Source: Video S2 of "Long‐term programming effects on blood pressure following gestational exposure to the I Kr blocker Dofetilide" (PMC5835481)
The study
The authors dose pregnant Sprague-Dawley rats by gavage with Dofetilide (2.5 mg/kg, a class III antiarrhythmic drug that blocks the IKr potassium channel) or water, daily from gestational day 11 to 14. They examine the embryonic heart in culture, and cardiovascular function in the adult offspring.

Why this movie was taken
It is the Dofetilide example; a separate video shows a control heart. The embryo was removed from the uterus 2 or 9 h after the dam was dosed, the yolk sac and amnion were opened, and it was equilibrated for 15 min in oxygenated medium at 37°C. It was then filmed on a heated stage through a dissecting microscope. Single panel, ordinary light, no fluorescent marker or stain; colours are natural. The methods state 20 s recordings at 30 frames per second; this file has 487 frames, and its playback timing is not confirmed. Gestational day and hours after dosing are not stated for this video. No scale bar, clock or labels; atria and ventricles are not marked.

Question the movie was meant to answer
How does the heart of a Dofetilide-exposed embryo beat, in rate, rhythm and coordination between its chambers?

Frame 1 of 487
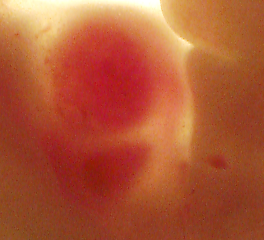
This is the heart of a mid-gestation rat embryo, already pumping while its chambers are still being divided. Haemoglobin in the blood provides the contrast, so a chamber darkens as it fills and pales as its thin muscle squeezes blood out. Here two blood-filled compartments, one large and rounded and one smaller and tapering, are separated by a pale, blood-poor band, probably the atrioventricular groove or canal. The larger is probably a ventricle and the smaller an atrium; the order of contraction should test this. The pale tissue flanking them could be more heart wall, an outflow region or neighbouring body wall.

Normally, pacemaker cells at the venous inflow fire, the atria contract, conduction slows through the atrioventricular canal, and the ventricles follow, one beat for each atrial beat. From other work, rat embryos at this stage rely heavily on IKr to repolarise, so Dofetilide prolongs the action potential and can cause slowing, dropped ventricular beats or arrest. The movie asks whether that happens in this heart.

At this instant both compartments hold blood, the larger one densely, so neither is fully emptied. It may be filling or pausing between beats; one frame cannot show rate, rhythm or drug effect.

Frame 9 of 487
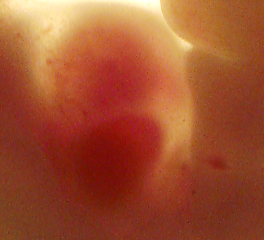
The ventricle contracts and ejects its blood while the atrium relaxes and fills. The large compartment goes from densely red to pale within about three frames (roughly 0.1 s if recorded at 30 per second), the fast emptying expected of ventricular muscle activated almost together. The smaller compartment was already enlarging as this began, and it keeps swelling and darkening into the atrioventricular groove after the ventricle is palest. That continued filling points to venous return, perhaps helped by the shortening ventricle drawing the junction toward itself. Some backflow through the canal, where cushions rather than mature valves guard the opening, cannot be excluded.

This reciprocal exchange supports the chamber identities. It also suggests that frame 1 caught the end of ventricular filling, with the atrium already small, probably just after its contraction. By frame 9 the ventricle's centre is slightly redder, so relaxation and early refilling have probably begun. One ventricular beat shows working contraction, but not yet rate or conduction ratio.

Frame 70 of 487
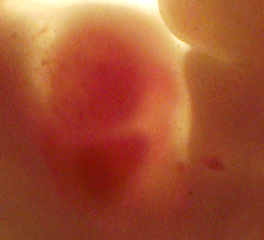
The heart beats in an uneven rhythm, because the atrium makes one early contraction that the ventricle does not follow. In each ordinary beat the atrium draws in sharply and the ventricle becomes densely full within a frame or two. The ventricle then empties over about three frames while the atrium refills. These full states fall at frames 13, 26, 38, 56 and 68, so the gaps are about 12 to 13 frames except for one of 18. If recorded at 30 per second, these are about 0.4 s and 0.6 s. At frame 70 the ventricle is partway through the ejection that began after 68.

The long gap has a visible cause. At frame 45, about seven frames after the previous atrial contraction, the atrium shrinks abruptly but less than usual. The ventricle has only just ejected and stays pale, then fills slowly with no second emptying. An impulse arriving then probably meets ventricle or canal muscle that is still refractory, or the canal is held closed by the contracted ventricle. The next atrial contraction follows about 11 frames after the early one, close to the ordinary interval, so the early beat may have reset the pacemaker.

IKr block could favour such a beat by prolonging repolarisation, but movement alone cannot show where it began.

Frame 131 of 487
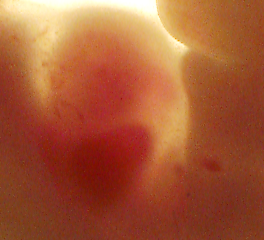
The heart settles into a repeating group of two ventricular beats followed by a longer gap. The ventricle is densely full at frames 85, 98, 115 and 127, so gaps of about 17 and 12 to 13 frames alternate and each group lasts about 30 frames. At 131 the ventricle is at its palest, just after ejecting, and the atrium is still refilling.

Each long gap again contains an early atrial contraction without a ventricular answer. At frames 74 and 104, about six frames after the second beat of a pair, the atrium draws back while the ventricle is still pale, and no ventricular emptying follows. The ventricle then fills slowly until the next full atrial push, about 11 frames later. This matches blocked atrial trigeminy in human fetuses, in which two ordinary atrial beats are followed by a premature one that does not reach the ventricle, leaving a pause (PMC3403126).

Atrial beats therefore outnumber ventricular beats by three to two here, and this is not a fixed 2:1 block. The other recorded heart, the control, beats evenly every seven to eight frames, so even the short gaps here are slow for this preparation. Slower pacemaking and early atrial beats could both follow from IKr block, although one heart cannot prove it.

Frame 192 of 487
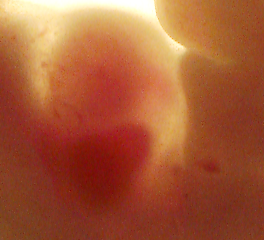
The pattern of two beats and a gap continues, then a second early atrial beat reaches the ventricle. The atrium contracts early at frame 133 without an answer, and full ventricular states follow at 145 and 157. Another early atrial contraction at 162 is also unanswered. This time the atrium contracts again at 167, only about five frames later. It leaves the ventricle only partly full, and the ventricle ejects at once, reaching its palest state by 169 to 170.

This third beat comes about ten frames after the full state at 157. The atrial contractions at 133 and 162, which failed to trigger the ventricle, came only five to six frames after the atrial contraction before them. The ventricle, or the canal leading to it, therefore seems to recover somewhere between those two intervals. The short filling time explains both the poor filling and the very empty ventricle after the beat.

The ventricle is then full again at 177 and 188, so its pale state at 172 and 192 is not one long pause or sustained contraction. The gaps from 157 are about 10, 10 and 11 frames, which briefly removes the long gap. At 192 the ventricle has just ejected and the atrium is only partly refilled. Paired early atrial beats suggest a transiently more excitable atrium or a short re-entry, which the movie cannot separate.

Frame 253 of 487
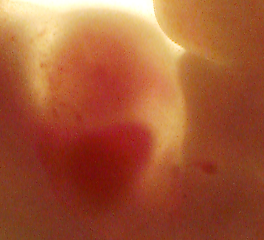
The heart again shows early atrial beats of both kinds, unanswered and answered. At frame 193 the atrium contracts early onto a pale ventricle and no ejection follows, so the gap from 188 to the full state at 205 lasts about 17 frames. The ventricle is full again at 217. At 222 to 223 the atrium once more contracts too soon, so its small size at 223 marks an unanswered beat beside a nearly empty ventricle.

At 227 a second early atrial contraction follows. It partly fills the ventricle, which ejects by 229 to 230 to one of its emptiest states. Full states return at 237 and 249, and by 253 the ventricle has ejected and the atrium has largely refilled. The sequence from 157 to 188 has thus recurred about 60 frames later, because two groups of about 30 frames lie between.

The timing rule also holds. Atrial beats about five frames after the last are not followed, whereas the one at 227, ten frames after the full state at 217, is. Because impulses at longer intervals conduct reliably, the block looks like ordinary or prolonged refractoriness meeting early beats rather than a failing canal. Prolonged repolarisation under IKr block would widen that refractory window, but its normal length in this heart is unknown.

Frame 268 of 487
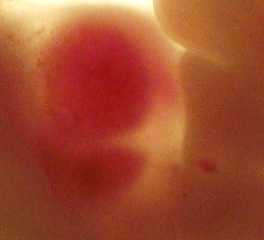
The atrium contracts early again and the ventricle does not follow, this time producing the longest gap so far. At frames 254 to 255, only five to six frames after the atrial contraction that filled the ventricle at 249, the atrium draws back sharply. The ventricle has just ejected, gains almost no blood and shows no emptying afterwards. The atrium is distended again by about 258.

The ventricle then fills gradually to 266, as a relaxing chamber taking in venous return would. The next atrial contraction, about 13 frames after the early one, completes the filling and leaves the ventricle densely full at 268. Ventricular full states are therefore 19 frames apart, near 95 per minute if recorded at 30 per second.

No second early beat follows the first here, unlike the sequence after 222, so the long gap is left open. The timing of the next atrial beat again fits a pacemaker reset by the early beat. The ventricle's silence is expected if it or the canal is still refractory so soon after the last beat, and Dofetilide could lengthen that state. This remains intermittent block of early beats, not 2:1 block of regular ones.

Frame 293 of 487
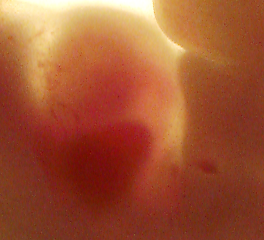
The ventricle follows two ordinary atrial beats, and then the atrium contracts early twice. After the full state at 268 the ventricle ejects by 272. The atrium contracts again at 280, about 12 frames later, and the second ejection is complete by about 285. The ventricle is less densely filled at 280 than at 268, as expected because 268 followed a much longer filling period.

At 285 to 286 the atrium contracts early onto the just-emptied ventricle, with no answer. It then refills briefly and contracts again at 291. The ventricle is partly full at 291 to 292 and ejects abruptly by 293, continuing to its palest by 294. The paleness at 293 is therefore a fresh ejection of a small volume, not a prolonged contraction left over from 285.

The atrial beat five frames after the last fails to reach the ventricle, whereas the one at 291, about 11 frames after the full state, conducts. This is the third such triplet of ventricular beats, after those at 167 and 227. The closeness of the early pair suggests atrial re-entry or repeated afterdepolarisations, either of which IKr block might favour, but electrical activity was not recorded.

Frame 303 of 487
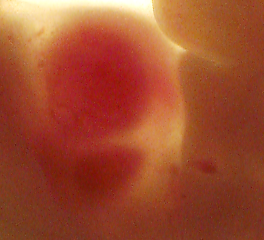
The ordinary atrial beat returns after the early pair, and the ventricle fills well. From frame 293 to 301 the atrium refills and stays distended, then shrinks sharply by 302 to 303 as the ventricle becomes densely full. The ventricle is palest at about 294 and gains blood slowly from then on before this rapid atrial filling. Blood therefore enters first by passive relaxation, then by an atrial push.

The atrial contraction at 302 to 303 comes about 11 to 12 frames after the early one at 291, which is close to the ordinary interval. The pacemaker has probably been reset by the early beat rather than paused. The ventricle's pale phase is likewise explained by the small ejection at 293 and its normal relaxation, so there is no need to suppose a contraction sustained by a prolonged action potential.

No early or unfollowed atrial beat occurs in this short stretch. Whether the ventricle answers the beat at 303 is not yet shown.

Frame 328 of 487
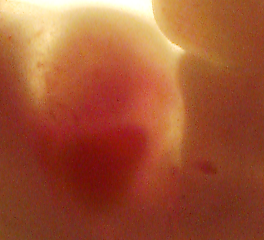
The ventricle answers two ordinary atrial beats, then a poorly filled third beat triggered by an early atrial contraction. It ejects the blood seen at frame 303 by 307. The atrium distends and empties into the ventricle by 315 to 316, and the ventricle ejects again by 320. That 12 to 13 frame spacing is near 145 per minute if recorded at 30 per second.

The atrium then contracts early at 321, about five frames after the last time, while the ventricle is still pale, and nothing follows. A second early contraction at 325 pushes a modest amount of blood across the canal. The ventricle is partly full at 325 to 326 and empties by 328. Tissue flanking the ventricle and groove gains blood as it does so, as in earlier ejections, which supports its being the outflow region or the neighbouring ventricle.

An atrial contraction precedes this early ventricular beat, so the beat is better explained by conduction from the atrium than by an early afterdepolarisation arising in the ventricle. The source of the disturbance is therefore more likely atrial. The group of two ordinary beats and an early one has now recurred after about 36 frames, counted from the full states at 280 and 316.

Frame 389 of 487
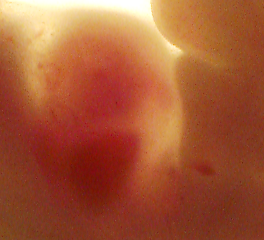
The heart repeats its group of three ventricular beats once more, then returns toward the simpler pattern. The ventricle is full at frames 337 and 348, each time beside a small atrium. At 353 to 354 the atrium contracts early onto the emptied ventricle without an answer. A second early contraction at 359 to 360 leaves the ventricle only partly full, and it ejects to its palest by 362.

Full states follow at 371 and 382, about 11 frames apart. At 389, seven frames after the last full state, the atrium is small again beside a pale ventricle, which marks another early atrial contraction. Whether a second early beat follows it is not yet visible. The groups ending at 316, 348 and 382 are about 32 and 34 frames apart, so the arrhythmia is persistent and fairly regular.

Within these groups the ventricle beats every 10 to 12 frames, and its filling varies with how long it has had to fill. The partly filled beat is the price of an early atrial contraction that does conduct. There is no arrest, no dropped answer to an ordinary atrial beat, and no sustained ventricular contraction between 348 and 389. IKr block could sustain the atrial disturbance, but the frames show only its mechanical result.

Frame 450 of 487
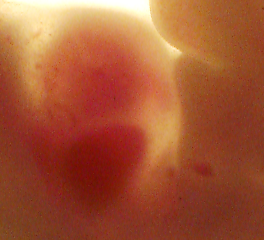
The heart returns to two ventricular beats followed by a long gap, each gap holding an unanswered atrial beat. No second early contraction follows the one at 389, and the ventricle fills slowly until the atrial push that leaves it full at 401, 19 frames after 382. It is full again at 413. The atrium contracts early at 418 to 419 beside a ventricle that has just emptied, and the next full states come at 430 and 444. At 449 the atrium contracts early once more, and at 450 it is just beginning to refill beside a pale ventricle.

The ventricular gaps are therefore 19, 12, 17 and 14 frames. The second beat of each pair, at 382, 413 and 444, falls about every 31 frames, as in the earlier groups of two. Longer gaps generally leave the ventricle fuller, because venous return has longer to act before the atrium contracts.

No early atrial beat reaches the ventricle in this stretch. The early contractions come only five to seven frames after the previous one, within the interval that has failed to conduct throughout. The rhythm disturbance is thus unchanged in kind, and it slows the ventricle by replacing some useful beats with ineffective ones. It fits an effect of IKr block without proving one.

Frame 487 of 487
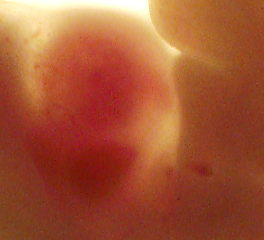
The heart ends with a slower ventricular rhythm in which each full beat is followed by an ineffective atrial one. After the early contraction at 449 the ventricle fills slowly, and the atrium pushes in the rest by 461. The ventricle has ejected by 464 to 465. At 467, about six frames after its last contraction, the atrium draws in again while the ventricle is nearly empty, and no ejection follows. The ventricle fills gradually until the next effective atrial contraction leaves it full at 480. By 485 it has ejected, and at 487 the atrium is suddenly small once more beside a pale ventricle.

The ventricular gaps are now 17 and 19 frames, near 95 to 105 per minute if recorded at 30 per second. The earlier pairs have given way to alternation, one effective atrial beat and one early, unanswered beat, like blocked atrial bigeminy in a fetus. The contraction at 487 ends the movie, so its outcome is unseen.

The coordination of effective beats remains good, with atrial contraction before every ventricular ejection. The trouble is extra early atrial activity that meets an unready ventricle. The control heart of the study beats evenly every seven to eight frames, so this heart is slower and irregular. That fits IKr block, but one embryo of each kind, of unstated stage, cannot assign the cause.

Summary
In this embryonic heart, venous blood distends the atrium, the atrium pushes it across the atrioventricular canal, and the ventricle ejects it in about three frames. Effective beats keep this order throughout, but extra atrial contractions break the rhythm. Until about frame 157 (5.2 s) the ventricle beats in pairs: about 12 to 13 frames separate the two beats, then a gap of 17 to 18 follows. After the second beat of each pair from 38 on (1.3 s), the atrium contracts again within five to seven frames, at 45, 74, 104 and 133 (1.5, 2.5, 3.5 and 4.4 s), and the ventricle does not answer.

From 162 to 362 (5.4 to 12.1 s) a second early atrial contraction often follows the first. Five of these, at 167, 227, 291, 325 and 359 (5.6, 7.6, 9.7, 10.8 and 12.0 s), trigger a poorly filled ventricular beat. From 382 (12.7 s) the long gaps return. After 444 (14.8 s) every effective beat is followed by an early atrial one, and full ventricular states at 444, 461 and 480 are 17 and 19 frames apart. No arrest was seen. Times assume 30 frames per second.

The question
The heart is slow and irregular, in a repeating pattern. Ventricular full states lie 10 to 19 frames apart, 13.3 on average, or about 135 beats per minute at 30 frames per second (110 if the file spans 20 s). The control heart beats evenly every 7.8 frames, about 230 per minute on the same assumption. Even the ordinary gap here, about 12 frames, is longer than the control's, so slowing and arrhythmia coexist.

Coordination is one-to-one for ordinary beats. Fifteen early atrial contractions have no ventricular answer, and a sixteenth falls on the last frame. The five that conduct come about 10 to 12 frames after the previous ventricular full state. Fixed 2:1 block of a regular atrial rhythm is not what happens. The pattern resembles blocked atrial trigeminy, later bigeminy, described in human fetuses (PMC3403126). IKr block could explain it, but there is one embryo of each kind, stage is not stated, and electrical activity was not recorded.

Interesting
1. The ventricle fills more after longer gaps, a strong relation across 36 beats. The early conducted beats are the poorest filled and eject least. Long-filled beats in the first 160 frames eject about as much as short-filled ones but leave more blood behind, so a Frank–Starling gain in ejection is not shown. Pacing at varied intervals while measuring true volume would test it.

2. The atrium starts to swell into the atrioventricular groove as the ventricle empties, beat after beat (for example, frames 1 to 9). Ventricular shortening may draw blood into the atrium before mature valves form, or blood may leak backward. The movement is real, its cause uncertain. Doppler or optical coherence tomography could show flow direction in the canal.

3. Each run of early beats is followed by an ordinary one about 10 to 14 frames later, near the usual interval, as if it resets the pacemaker. Atrial afterdepolarisations, re-entry through the atrium or canal, or a fast pacemaker that often fails to capture the atrium (most gaps are near multiples of six frames) could each do this. Confidence in the timing is high, in the mechanism low. Mapping voltage and calcium in treated and control hearts, with and without washout, would separate these.

